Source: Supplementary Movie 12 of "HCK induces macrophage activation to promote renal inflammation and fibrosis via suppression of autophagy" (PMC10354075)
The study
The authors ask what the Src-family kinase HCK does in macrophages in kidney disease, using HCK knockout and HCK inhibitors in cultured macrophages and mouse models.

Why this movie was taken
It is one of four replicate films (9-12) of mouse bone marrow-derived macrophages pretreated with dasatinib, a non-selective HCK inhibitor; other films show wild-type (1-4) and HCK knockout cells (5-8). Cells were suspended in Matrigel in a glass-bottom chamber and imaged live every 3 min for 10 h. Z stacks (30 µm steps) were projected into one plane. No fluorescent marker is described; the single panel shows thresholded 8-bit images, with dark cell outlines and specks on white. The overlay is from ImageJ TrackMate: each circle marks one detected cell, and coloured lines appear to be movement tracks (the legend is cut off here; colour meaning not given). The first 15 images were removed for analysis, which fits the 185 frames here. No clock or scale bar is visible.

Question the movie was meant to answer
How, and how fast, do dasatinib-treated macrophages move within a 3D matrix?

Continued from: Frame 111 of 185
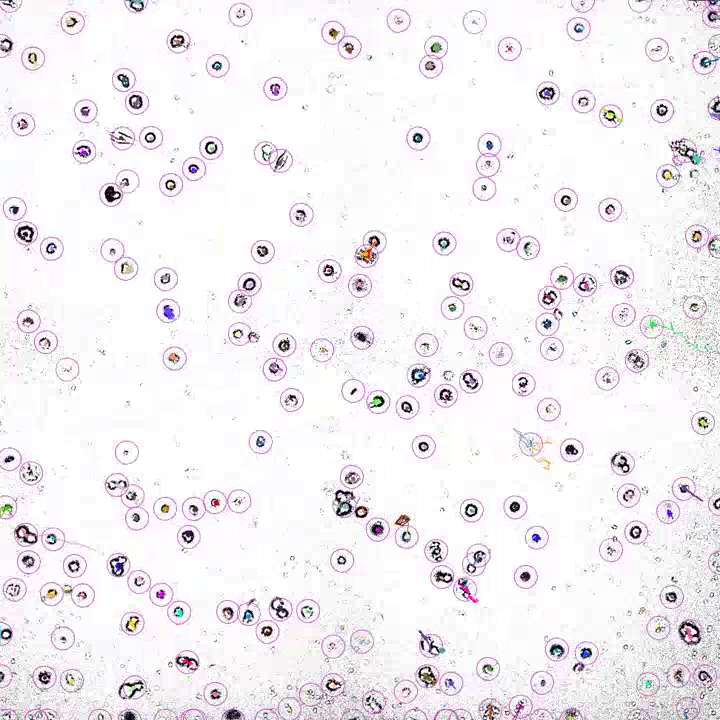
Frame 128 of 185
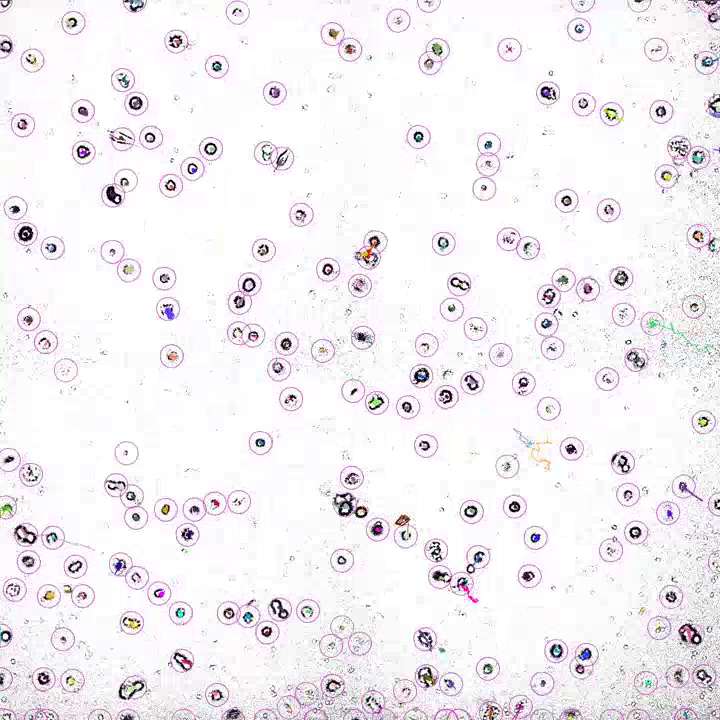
A small macrophage near the bottom is lost against the cell that had touched it. For the first 12 minutes it remains a lobe on the flank of the shortened macrophage; then, from one image to the next, the lobe is gone and a single oval profile remains, with the neighbour's old site empty. Engulfment would look like this, and phagocytosis is a core macrophage function, but fusion, movement to another depth or collapse of the small cell would too. The oval cell then stays in place.

The faint traveller right of centre has set off again. It lingers for roughly the first 20 minutes, then over the next half hour drifts through apparently cell-free gel, ending more than a cell diameter farther from its dark neighbour. A pause, then steadier movement, fits a front that lapses and re-forms, so persistence rather than force generation may limit travel. It is detected only intermittently, so its identity is probable.

The upper-left spindles hold their shape, and the earlier traveller settles with the third cell into one broad mass. To its right, the macrophage that had advanced onto its upper neighbour re-emerges as a ring on that neighbour's other side. Most other macrophages remain confined.

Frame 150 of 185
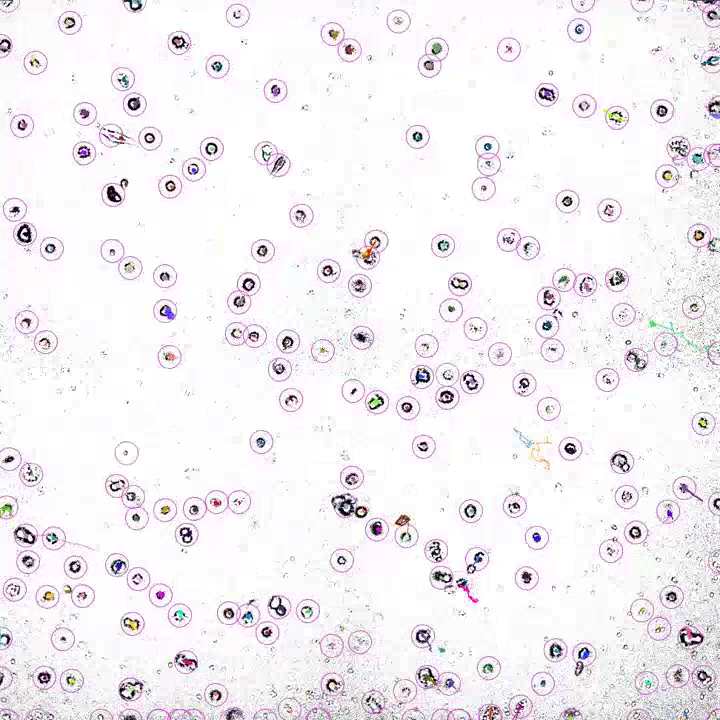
The faint traveller right of centre makes its clearest advance in these 66 minutes. It hesitates for a few minutes, then crosses more than two cell diameters of apparently empty gel in about 18 minutes and reaches a rounded cell, beside which it stays. Weak speckles mark its path in successive images, so it is probably the same cell, though it is often too faint to be circled. It slows once it meets a neighbour, which again suggests that cell surfaces, or the gel around them, offer a hold.

One upper-left spindle begins to move as well as stretch. It lengthens by about a fifth, its rear draws in, and its body shifts along its own axis by less than a cell diameter. That is the pattern expected when a front holds while the rear is released, and it appears only after hours in the gel.

To the right of the row, the thin ring that had passed around its upper neighbour moves on toward the next cell on the left. The oval macrophage near the bottom stays in place, and the earlier traveller and third cell broaden into a wider, uneven profile without parting. Most others stay confined.

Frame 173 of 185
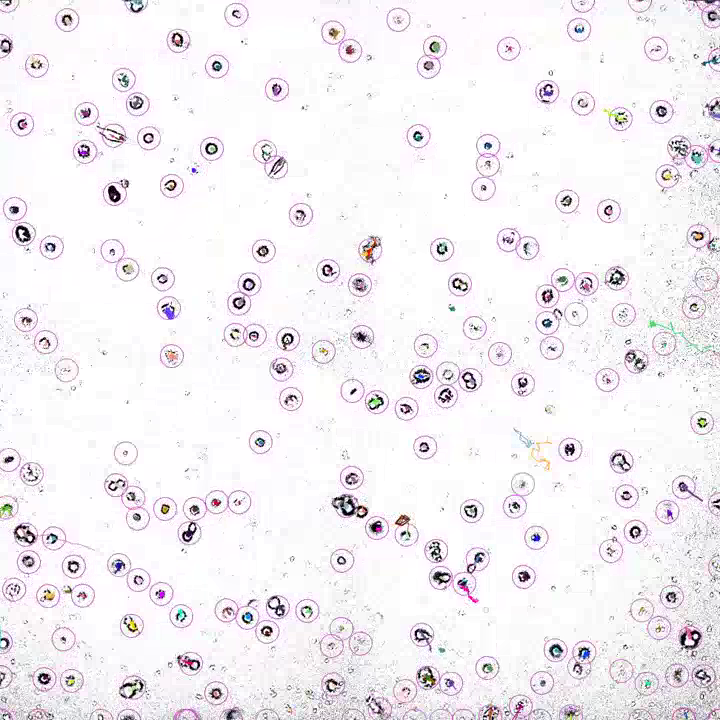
A macrophage well to the left of the earlier traveller repeatedly pushes a lobe toward a neighbour without following it. Within 12 minutes its two-lobed outline pulls apart into a dense body and a small ring nearer the cell above; the ring rejoins, separates again by about 30 minutes, then stays attached as an irregular lobe. The body does not follow. A protrusion whose neck becomes too thin to see, or a second small cell pressed against the first, would both look like this.

In the upper centre, the ring that had sat beside the irregular macrophage loses its separate outline as the larger body draws toward it, and the pair ends as one elongated profile. Cells pulling together or sliding into overlap are likelier than fusion, which nothing here reports.

One upper-left spindle stretches to nearly two and a half times its early diameter and remains polarised. The faint, speckled cell right of centre stays with its rounded neighbour, shifting around its upper side. To the right of the row, the thin ring reaches the cell on the left and can no longer be told apart from it. The earlier traveller and third cell remain a broad joint mass, and most others remain confined.

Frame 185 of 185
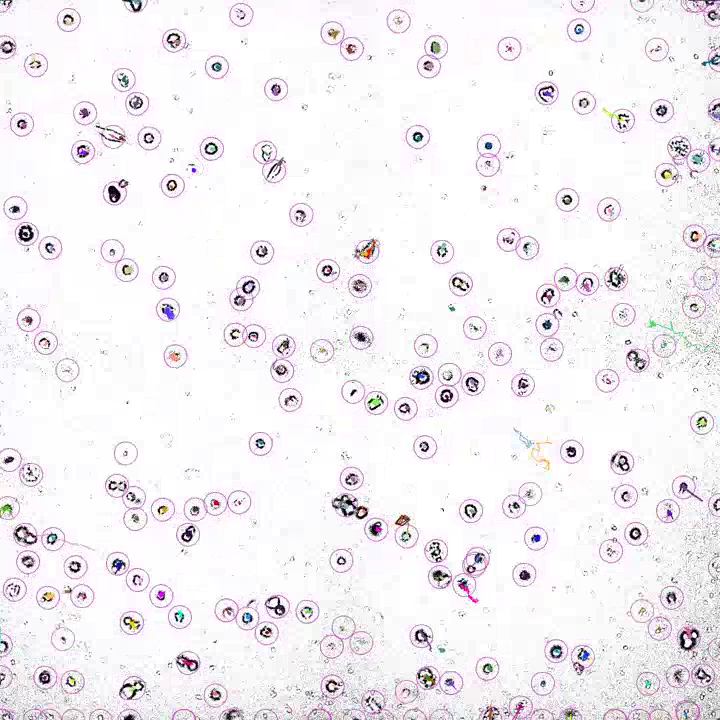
The macrophages end the film still remodelling without going far, but the faint, speckled cell right of centre makes one more small excursion. Over these 36 minutes it swings first to the left and then back across the upper side of its rounded neighbour, ending on the right, with a path of roughly one cell diameter while the neighbour barely shifts. That resembles crawling along a cell surface, as the earlier traveller did, though drift in depth and weak outlines remain possible. It is probably the cell that had crossed the gel to this neighbour.

The upper-left spindles finish elongated, and the upper-right cell has crept nearly two cell diameters from its original place, so a few cells became polarised or gained slow, directed movement late. The cell to the left of the earlier traveller again sends up and withdraws a lobe in place, and the joint mass stays put.

Under dasatinib, cortical contraction persists for the whole recording while net travel stays rare, consistent with limited grip, polarity or matrix clearance. Dense gel could have the same effect, and only the wild-type and knockout films can separate drug, HCK and gel effects.

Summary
To move through Matrigel, a macrophage must extend an actin-driven front, grip or wedge against the gel, pull its rear in and find or digest a path. Dasatinib-treated macrophages mostly did the first step without the rest. From frame 1 (about 45 min into imaging) to frame 185 (about 9.2 h later), most stayed compact and within about a cell diameter of their start, while some extended and retracted within minutes. One cell below the centre circled in its pocket about every 12 min (frames 12 to 36).

A few cells did travel. A blurred cell in the lower left crossed about ten cell diameters, passing neighbour after neighbour, between frames 28 and 55, then vanished at the field's edge. The circling cell crossed three neighbours by frame 60 and stopped. Near the right edge a small cell shuttled between two sites. A faint cell right of centre moved in bouts and reached a neighbour at about frame 136. Late on, two upper-left cells became lasting spindles (from about frames 72 to 84), and an upper-right cell crept nearly two diameters between about frames 76 and 185.

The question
The movie answers partly. Most cells moved by reversible shape change with little net travel. Of 111 cells whose circles could be followed for most of the film, about 10% ended more than roughly one cell diameter away, some of them through identity switches. The exceptions spanned a wide range: about ten diameters in 80 min for the blurred cell, about three of its own diameters in 72 min for the large traveller (frames 36 to 60), and nearly two in over 5 h for the upper-right cell. Speed in micrometres cannot be given without a scale bar, and flattened depth and missed detections make paths approximate.

The same rough count in other films gave 7 of 139 cells in two wild-type films, 6 of 104 in two knockout films and 5 of 107 in another dasatinib film. By this coarse measure, confinement is not peculiar to dasatinib, so the gel probably contributes much of it. It does not replace the authors' velocity and persistence analysis, and it cannot show that dasatinib slows the cells or that HCK is responsible.

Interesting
First, two rounded macrophages became lasting spindles after hours, one reaching almost two and a half times its early diameter. In other work macrophages use an adhesive, protease-dependent mode in Matrigel (PMC6167950), and loss of HCK impairs that mode but not amoeboid movement (PMC4594015). The spindles could mean slow matrix engagement, or recovery if the reversible inhibitor was washed out after pretreatment. I am confident of the shape, unsure of the cause. Test: compare continuous drug with washout, measuring phospho-Src-family kinases and spindle frequency over time.

Second, the travellers tended to follow neighbouring cells. These may offer grip, or gel they have already loosened. Confidence is moderate for the paths and low for the mechanism; the blurred cell may lie at another depth. Test: vary cell density and protease inhibition, with labelled matrix and finer z-steps.

Third, near the bottom a small cell came against the flank of a retracting macrophage (frames 107 to 115) and was gone by frame 116, leaving one oval profile. Engulfment, fusion, overlap, collapse or loss from focus could explain this; confidence in engulfment is low. Test: mix two membrane- and nucleus-labelled populations with a death dye and image by confocal microscopy.

Fourth, the 12-min circling suggests a protrusion or contraction travelling around the cortex. Images every 3 min could disguise a faster cycle. Test: image actin and myosin reporters every few seconds, with and without drug.

